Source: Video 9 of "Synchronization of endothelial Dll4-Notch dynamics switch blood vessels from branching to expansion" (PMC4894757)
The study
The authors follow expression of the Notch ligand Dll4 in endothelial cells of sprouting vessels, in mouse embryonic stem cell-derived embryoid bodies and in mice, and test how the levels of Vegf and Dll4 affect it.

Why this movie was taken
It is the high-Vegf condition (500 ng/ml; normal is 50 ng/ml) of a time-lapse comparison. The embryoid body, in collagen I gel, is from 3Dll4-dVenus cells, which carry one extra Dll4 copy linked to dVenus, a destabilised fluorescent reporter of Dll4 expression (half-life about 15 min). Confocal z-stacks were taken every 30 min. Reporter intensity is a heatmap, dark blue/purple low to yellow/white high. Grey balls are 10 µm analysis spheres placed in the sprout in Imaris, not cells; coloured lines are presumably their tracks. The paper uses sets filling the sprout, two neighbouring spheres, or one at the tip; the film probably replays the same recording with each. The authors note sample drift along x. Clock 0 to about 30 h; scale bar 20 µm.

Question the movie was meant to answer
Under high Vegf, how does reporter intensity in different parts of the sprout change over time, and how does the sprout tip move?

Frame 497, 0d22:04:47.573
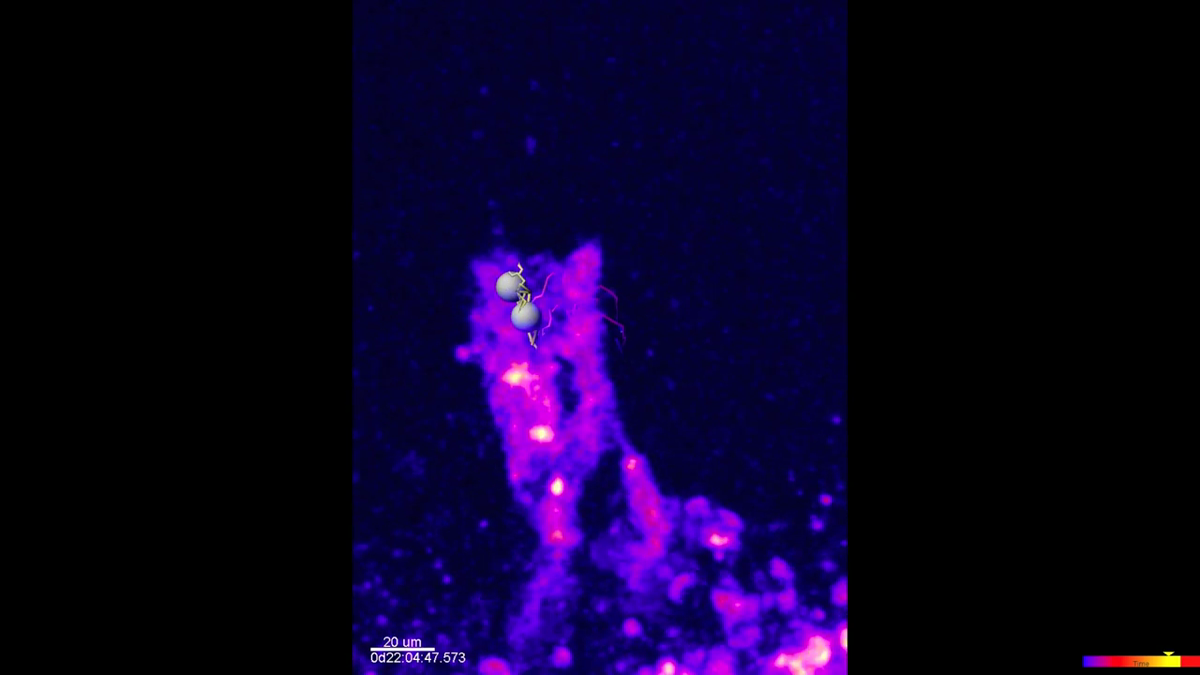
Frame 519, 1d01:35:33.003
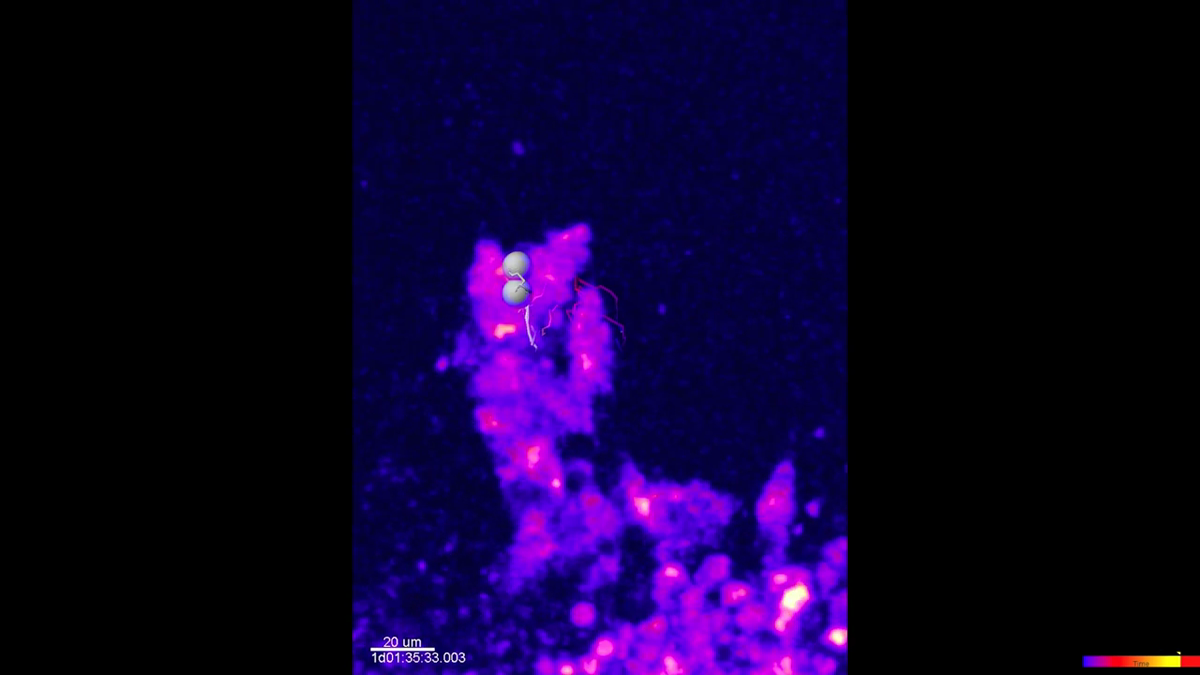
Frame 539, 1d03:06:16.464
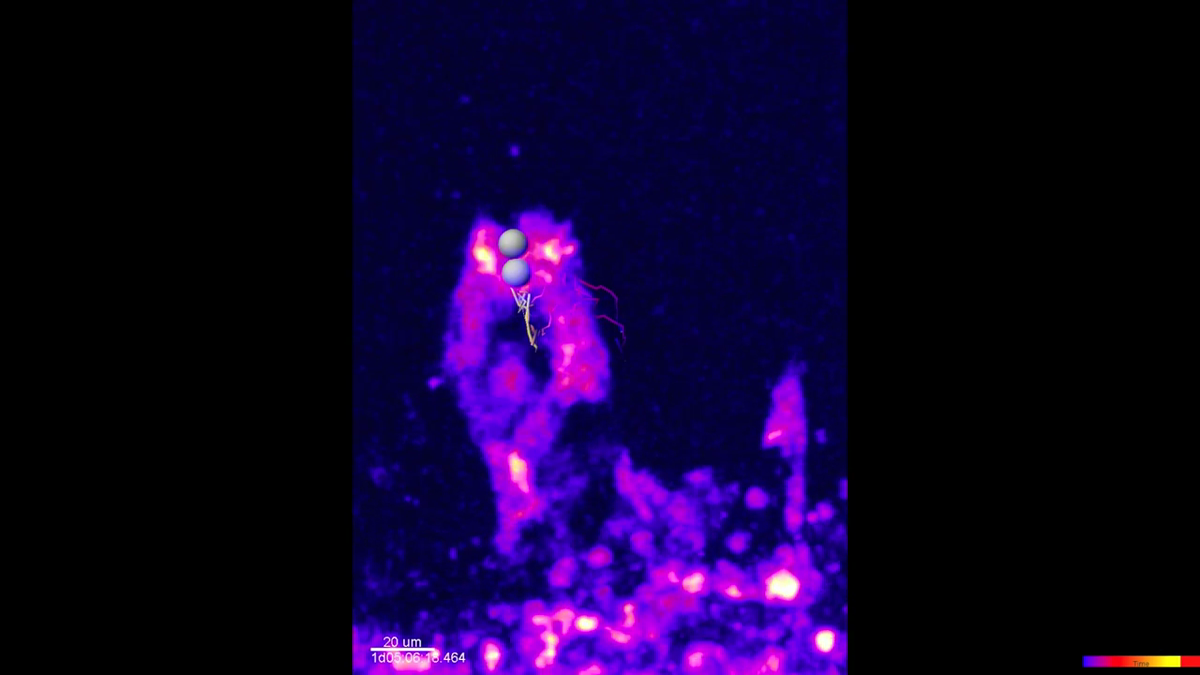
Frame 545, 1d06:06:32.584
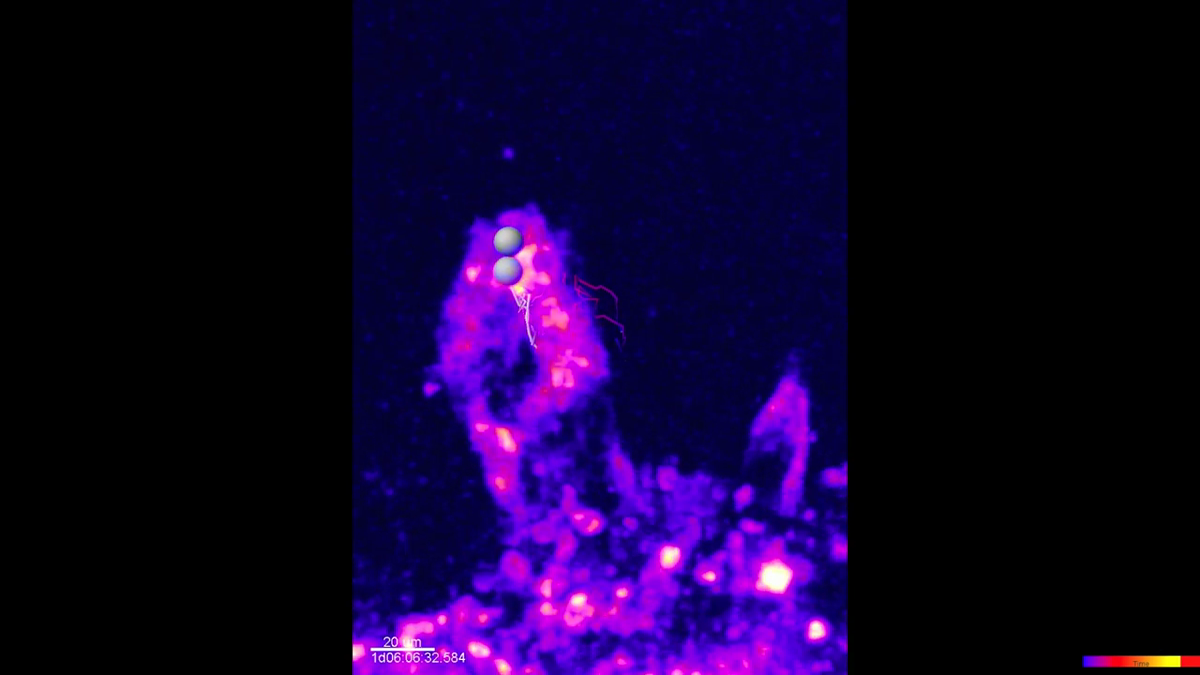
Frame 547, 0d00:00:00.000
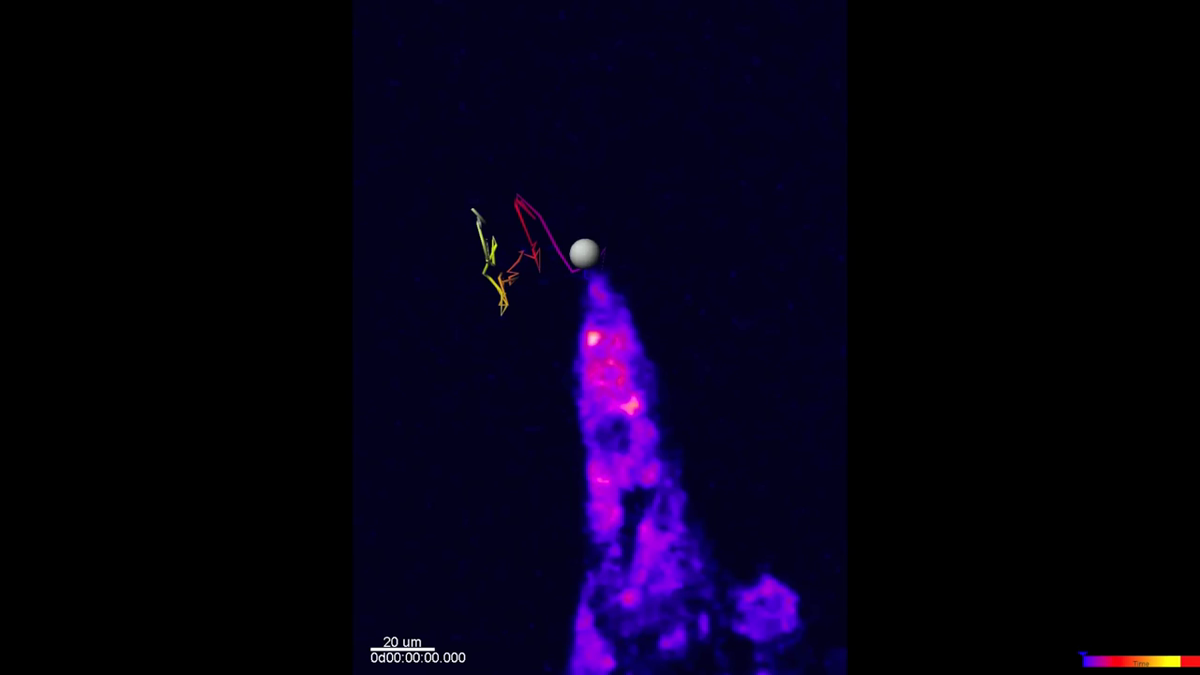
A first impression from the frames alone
Dll4 pulses repeatedly begin in the head and reach the stalk later, like a tip-to-base sequence. Seen: the head brightens at about 17.5-18.5 h, and the stalk carries the intense foci by 20.5-22 h. The head brightens again at 26-26.5 h, and the lower stalk and flank follow at 28-29 h. A weaker early case is the flare behind the tip at about 1 h that becomes a chain toward the base by 3 h. This order fits neither sprout-wide synchrony nor a fixed tip-stalk pattern. Known: Dll4-Notch signalling acts through cell contact, and delayed feedback can make coupled cells oscillate. Inference: clusters of in-phase cells may be coupled with a phase lag, so that Dll4 activity relays from front to base. Alternatives are a Vegf gradient, cells moving baseward with their reporter, or chance, since there are only two or three pulses.

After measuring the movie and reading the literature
No consistent tip-to-base relay of Dll4 pulses
In one vessel sprout given high Vegf, bright patches of the Dll4 reporter appear at different times in the head and the stalk, but the shifts run in both directions, so a repeating tip-to-base relay is not supported by this film.

The first reader saw Dll4-reporter pulses starting in the head of a high-Vegf sprout and reaching the stalk later, and proposed a relay from front to base. The brightenings are there. A consistent order is not. Nuclear tracks, a constitutive marker and a Notch inhibitor, which would decide the mechanism, are absent from the film.

The film replays one 61-point recording; I measured the first replay, which has no spheres over the tissue. A kymograph shows a weak head pulse at 17.5-18.5 h, a bright mid-stalk at about 19.5-25 h, a strong head pulse from 26 h and a lower focus at 28-29 h.

Some results favour the claim. Each of three head peaks has a later low-stalk high, but only two of three are resolved peaks. The bright zone moves baseward at 17.5-22 h (p = 0.03) and over 7-17 h (p = 0.05-0.06), in both frames. The tip-frame direction index over the whole film was baseward at 30 um (p = 0.007).

More goes against it. The low stalk peaks five times in 30 h, so one follows almost any head pulse, and one precedes the 18 h pulse. The base peak at 28.5 h coincides with the head peak. The bright zone moves tipward at 15.5-18.5 h and 20.5-27 h. No lag between head and stalk zones is significant. In the flagged window the index, which detects a synthetic wave, is about zero measured from the tip and tipward in the fixed frame.

The tipward shift is not a firm find either: allowing for window choice, p is 0.06-0.14. None of three other movies shows a significant baseward lag, but only one could be tested in both frames.

The plainest reading is that clusters of cells rise and fall at different places while the sprout extends, retracts and re-extends. The head is brighter when the sprout is extended (rho = 0.39). The authors report synchronised tip clusters coupled to advance and retraction, and plot the head in Fig. 4p and r. They do not examine the lower stalk and liken the system to somitogenesis waves only by analogy. Fig. 4 supplement 1 shows single cells that both fluctuate and move, and endothelial cells move both ways in sprouts, so moving cells remain possible.

What survives is that, in this one sprout, head and stalk do not brighten together. Direction and cause are undetermined.

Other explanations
1. Delayed-feedback relay, tip to base (first reader), about 8%. For: 2 of 3 head peaks have a resolved later low-stalk peak, baseward shifts at 7-17 and 17.5-22 h. Against: no consistent sign, tipward shift 20.5-27 h, no significant zone lag from the head, no repeat.
2. Stalk-to-tip hand-over during re-extension, about 6%. For: 20.5-27 h slope (p = 0.015 in a window chosen after looking) and lab-frame index. Against: allowing for any window, p = 0.06-0.14; tip-frame index about zero; one event.
3. Cells moving with their reporter: likely contributor, not exclusive of the best explanation. For: tipward optical flow of about 13 um in 19-27 h; cells move both ways in sprouts. Against: bright zone moved about 40 um; flow on a fluctuating reporter underestimates jumps, and 17.5-22 h flow was also tipward (-7 um) while the bright zone moved baseward.
4. Vegf distribution or the growing bright mass at the base: not testable.
5. Display, depth or focus: background stays low, repeated frames removed; rotation in the projection cannot be excluded.

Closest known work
PMC4894757 (opened): nearest; same recording, same head pulses tied to extension. Left over: stalk timing, in which no reliable order was found.
PMC6594931 (opened in passages): endothelial cells in aortic sprouts move forwards and back, with U-turns and overtaking; no Dll4 reporter.
PMC5113036 (opened in passages): model of timing in Dll4-Notch cell pairs; no wave along a sprout in the passages read.
PMC4299275 (abstract only): Notch1, Dll1 and NICD waves across presomitic mesoderm; the analogue of the proposed relay in another tissue.
PMC4654812 (abstract only): tip cell overtaking in models.

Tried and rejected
Zone cross-correlations with phase-randomised controls: nothing significant; pairs with the 75-100 um zone failed on missing data. Tip-frame index alone: baseward p = 0.007 at 30 um, rejected because it was absent in the lab frame, in the flagged window and without detrending. My own tipward reading as a firm event: weakened by the any-window test. Regression p values of a check ignore autocorrelation and were replaced by the block-shift null for the tip frame; lab-frame slopes have no such null. Optical flow recovered a synthetic 6 px shift but cannot separate moving cells from moving expression. Lab-frame index in Videos 7 and 14 could not be computed.

